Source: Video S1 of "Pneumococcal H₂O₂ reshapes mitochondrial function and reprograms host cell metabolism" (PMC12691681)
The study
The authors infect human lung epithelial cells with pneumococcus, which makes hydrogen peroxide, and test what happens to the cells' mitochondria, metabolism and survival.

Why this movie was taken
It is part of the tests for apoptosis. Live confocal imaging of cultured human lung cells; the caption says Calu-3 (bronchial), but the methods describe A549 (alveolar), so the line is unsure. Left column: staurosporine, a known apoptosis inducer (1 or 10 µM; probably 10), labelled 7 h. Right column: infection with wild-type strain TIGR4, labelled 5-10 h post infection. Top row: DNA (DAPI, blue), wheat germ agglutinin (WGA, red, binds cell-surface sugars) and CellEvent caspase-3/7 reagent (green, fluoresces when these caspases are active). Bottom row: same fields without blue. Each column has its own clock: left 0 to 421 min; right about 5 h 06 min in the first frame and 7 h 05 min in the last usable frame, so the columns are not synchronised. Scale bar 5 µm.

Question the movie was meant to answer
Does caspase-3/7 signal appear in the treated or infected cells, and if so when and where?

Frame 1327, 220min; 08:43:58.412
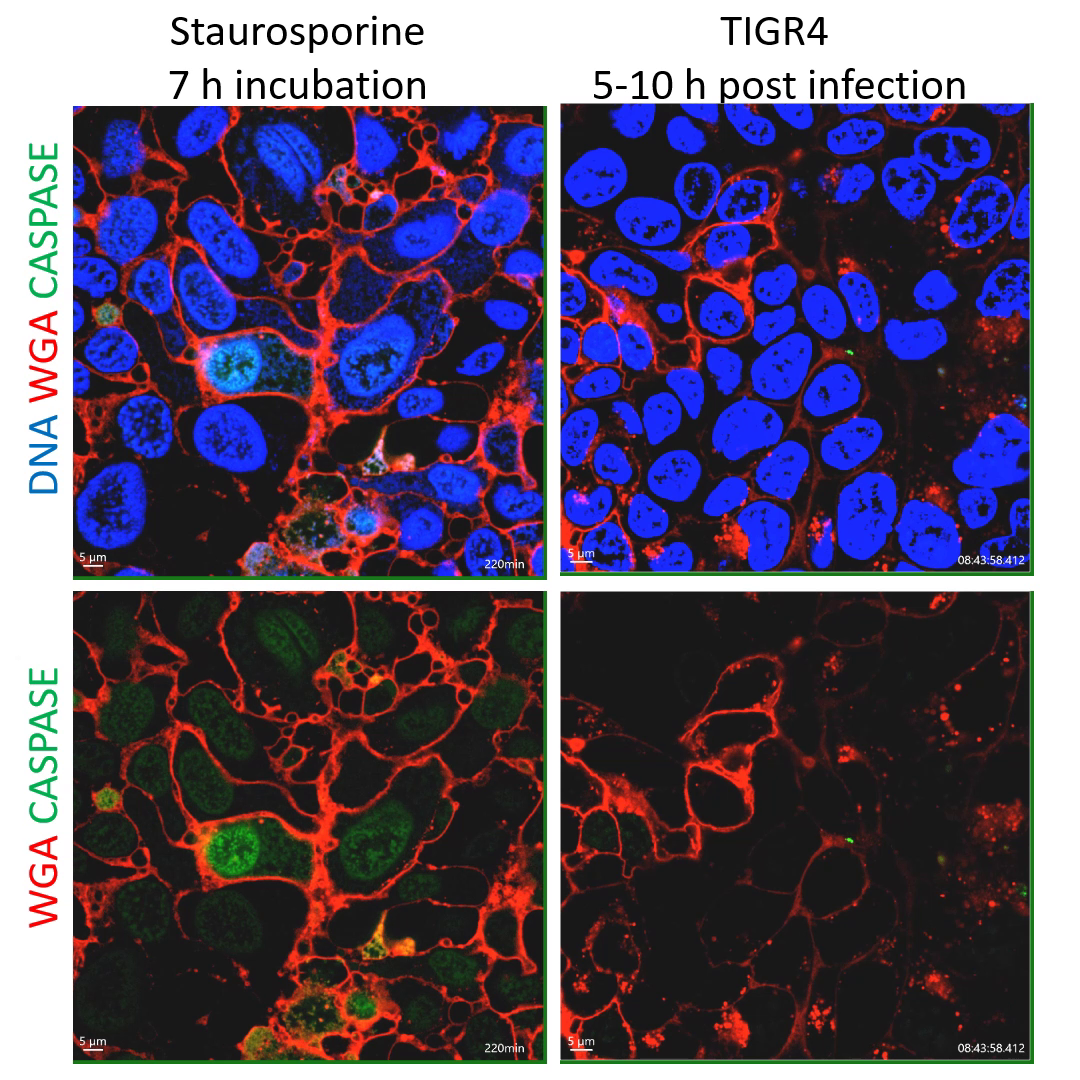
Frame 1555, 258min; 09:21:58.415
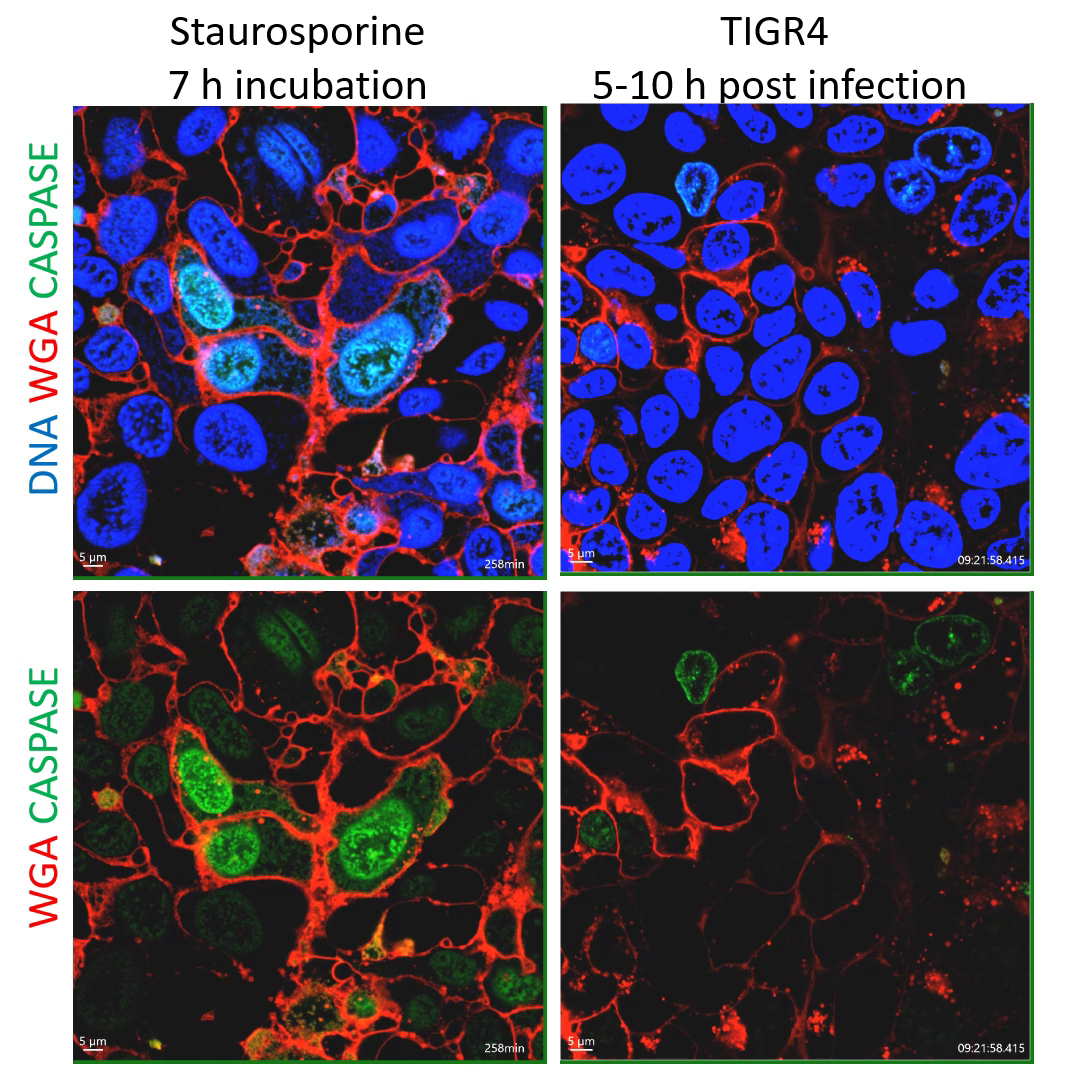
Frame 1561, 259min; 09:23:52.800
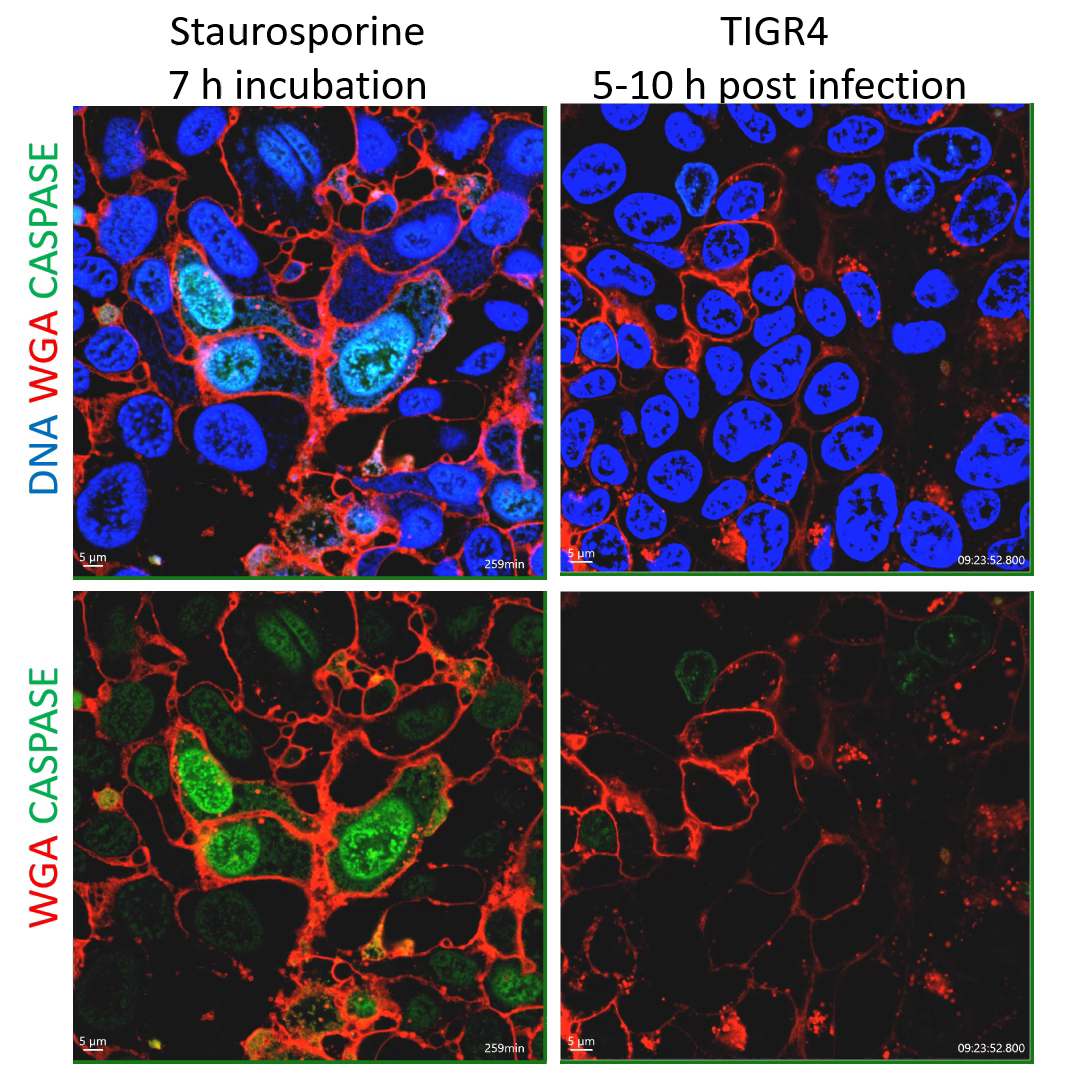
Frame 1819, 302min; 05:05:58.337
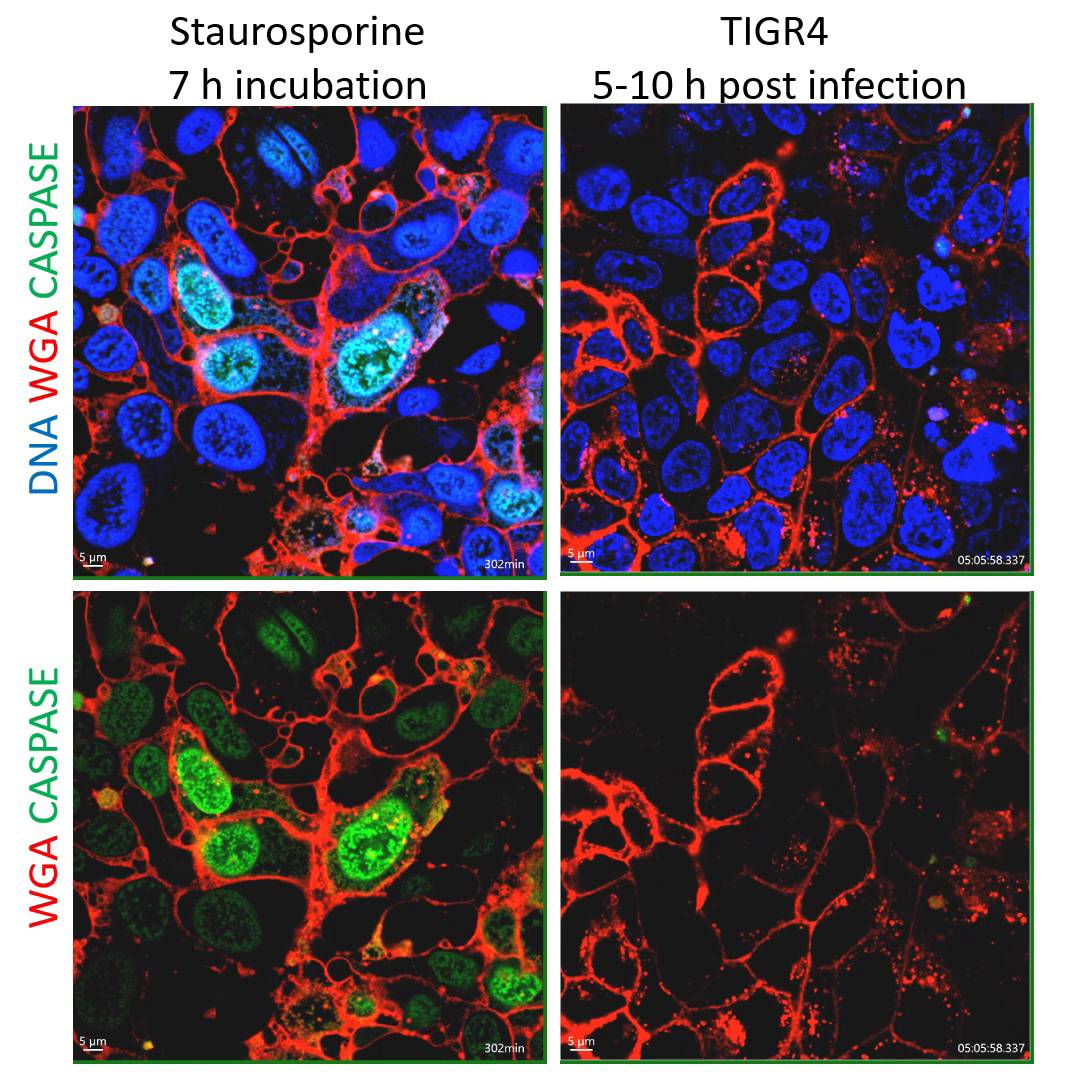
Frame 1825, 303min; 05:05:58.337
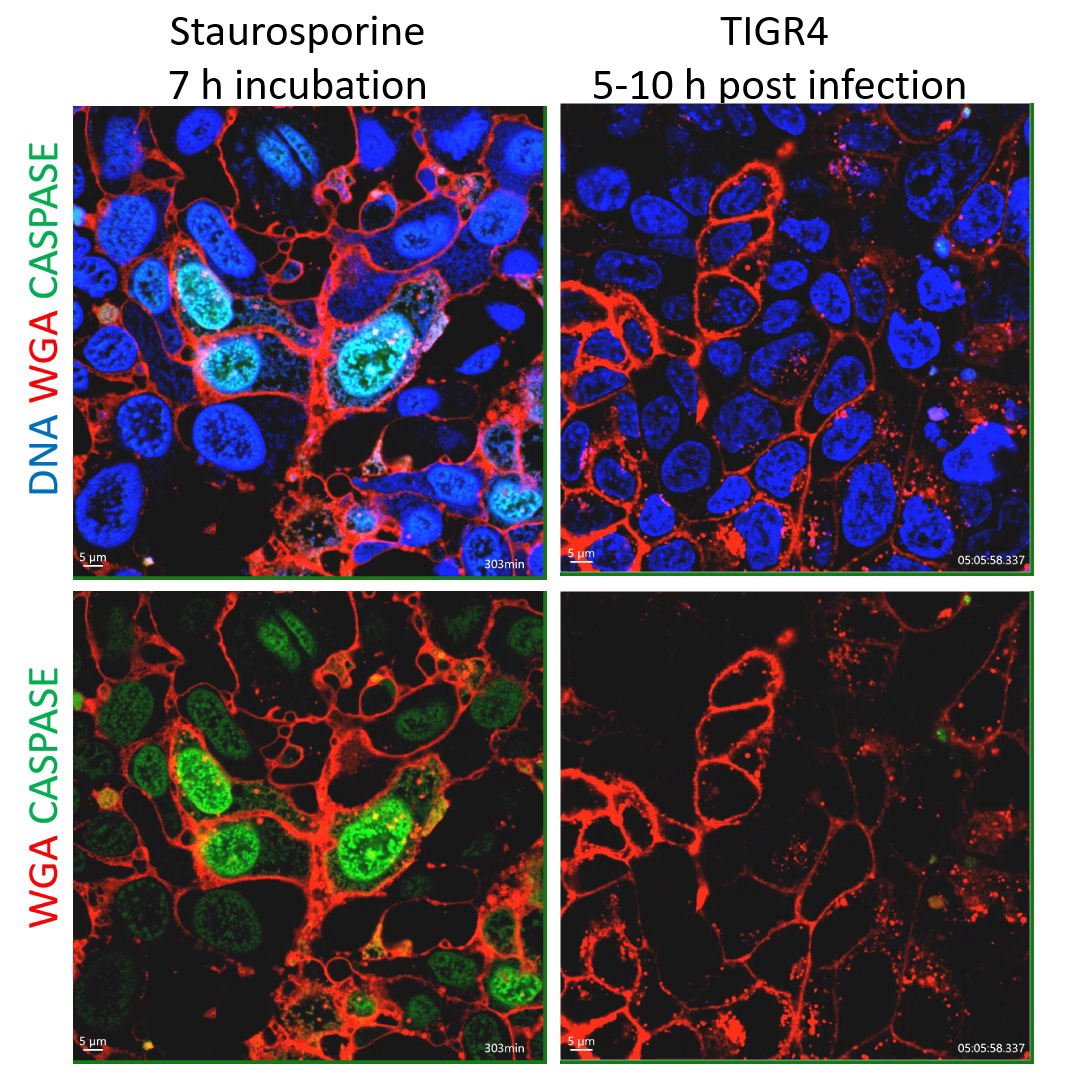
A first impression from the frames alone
Nuclei stay whole for hours after strong caspase-3/7 signal. The nucleus left of centre doubles its signal at about 178-184 min and is still one oval body at 421 min. The large nucleus to its right stays whole from about 261 min. Classical apoptosis usually shrinks and fragments nuclei within an hour or two of executioner activation. Inference: activity may be too low for CAD or lamin cleavage, early leakage may stop the programme, or staurosporine may block the ROCK-myosin contraction that tears nuclei apart.

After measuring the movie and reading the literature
Caspase-bright nuclei stay whole for hours
In one field of staurosporine-treated lung cells, 14 of 15 nuclei that lit up with a caspase-activity dye were still in one piece at the end, five of them at least 112 minutes after lighting up, but other staurosporine samples in the same paper show plenty of fragmented nuclei, and the cause of the difference was not tested.

The observation holds, within limits. Followed forward from about 80 min, 15 of 21 nuclei became clearly green, and 14 of those 15 were single oval bodies at 421 min. None broke into several round fragments. The exception ends as two smaller bodies, and its cleft predates the bright signal. Only five nuclei were followed for 112 to 241 min after onset, so 'hours' rests on five cells. The named pair is among them: the cell left of centre steps at about 172-184 min, and the large nucleus to its right at 250-260 min. Neither shrinks after its step. Gain drift, splices and bleed-through were excluded. DAPI is saturated, so mild condensation could be missed. Some nuclei faded or left the plane without green, and some shrunken coloured bodies have no known origin.

The cause is not tested. The movie has no viability dye, inhibitor or CAD and lamin staining, and no second movie exists. I could test one idea, leakage. Of nine nuclei with an abrupt green step, six later gained WGA inside, against none of eight without a step. Six of nine also showed a cytoplasmic DAPI jump at the step, but only four showed both. Several measurements go against leakage as the reason for whole nuclei. The nucleus that stayed whole longest shows neither sign. WGA enters after the green step, not before it. A slow DAPI rise occurs in cells without a step as well. The paper's flow cytometry finds most caspase-positive cells still excluding SYTOX at 4 h. Leakage therefore accompanies or follows the signal in many cells here, but is not shown to stop nuclear breakup. Low CAD activity or short observation fit nearly as well.

The source paper weakens any general claim. Figure 7E, at 7 h, shows many whole green nuclei. Figure S5, at 5 h, shows abundant round green fragments at both 1 and 10 µM. A drug-wide block of fragmentation is thus contradicted. Field, sample or cell line must matter, and the line is uncertain, Calu-3 in the legend and A549 in Methods. In the passages I read, the authors do not discuss nuclear persistence.

Caspase activation without nuclear breakup under staurosporine is already reported in glioblastoma cells (PMC8583586), and leakage after caspase-3 through gasdermin E is known (PMC8720079). What remains new is live timing in a lung line, in one field. The practical point is modest: a green nucleus in this movie does not by itself establish completed classical apoptosis.

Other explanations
1. Low or mislocalised CAD, incomplete lamin cleavage or weak caspase activity (30%). For: known for staurosporine in glioblastoma cells with active caspases; cell A stays whole without leakage. Against: fragments are common in the authors' own 5 h staurosporine stacks. No CAD or lamin data.
2. Simply too little time in most cells (10%). For: 9 of the 14 whole bright nuclei were not shown to last 112 min. Against: A, B, C, D, O.
3. Staurosporine blocks ROCK-myosin tearing (5%). For: broad kinase inhibitor (established knowledge). Against: fragments at the same stated drug and dose in Fig S5; blebs in the movie.
4. Green is mostly dye or DNA access, phototoxicity or cleaved dye from neighbours (7%). For: parallel slow ramps in G, H, L; imaging in 50 µg/ml DAPI. Against: cell-specific steps; caspase+/SYTOX- cells by flow.
5. Fragments out of plane (3%). Against: whole green nuclei in the 7 h z-stack of Fig 7E, though at low resolution and not proven to be this field.

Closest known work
Nearest, PMC8583586 (opened): staurosporine activates caspases in glioblastoma cells, yet only 3.75% of LN-18 nuclei fragment at 24 h, linked to low or excluded CAD; IMR-5, IMR-32 and MCF-7 are cited as similar. Same: active caspases without nuclear breakup under staurosporine. Differs: those nuclei shrink and condense; fixed cells. Left as new: only the lung line and the live per-cell timing, in one field.
PMC8720079 (opened): caspase-3-activated GSDME speeds membrane permeabilisation of apoptotic L929 cells, with 10 kDa dextran entering before SYTOX stains DNA. Same: gradual leakage after caspase activation. Differs: anti-Fas, flow cytometry, GSDME tested.
PMC12697764 (keyword read gave no match; abstract only): secondary necrosis without GSDME.
PMC2713420 (abstract only): nuclear events depend on caspase-3 but are separable.
The ROCK-myosin nuclear disintegration paper recalled from memory was not found; lead only.

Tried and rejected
Gain drift or splice: rejected. Green bleed into red: rejected (cell E). Selection from the last frame: found in my first count and replaced by forward tracking. Slow cytoplasmic DAPI rise as a leakage warning: rejected, since it also occurs in cells without a step. Leakage before the green step: not supported, WGA follows it. General staurosporine block of fragmentation: contradicted by Fig S5. Early apparent shrinkage of A (3,637 to 2,314 px by 60 min, then regrowth): not counted because of focus and saturation change. A check returned nothing and was replaced by a check.

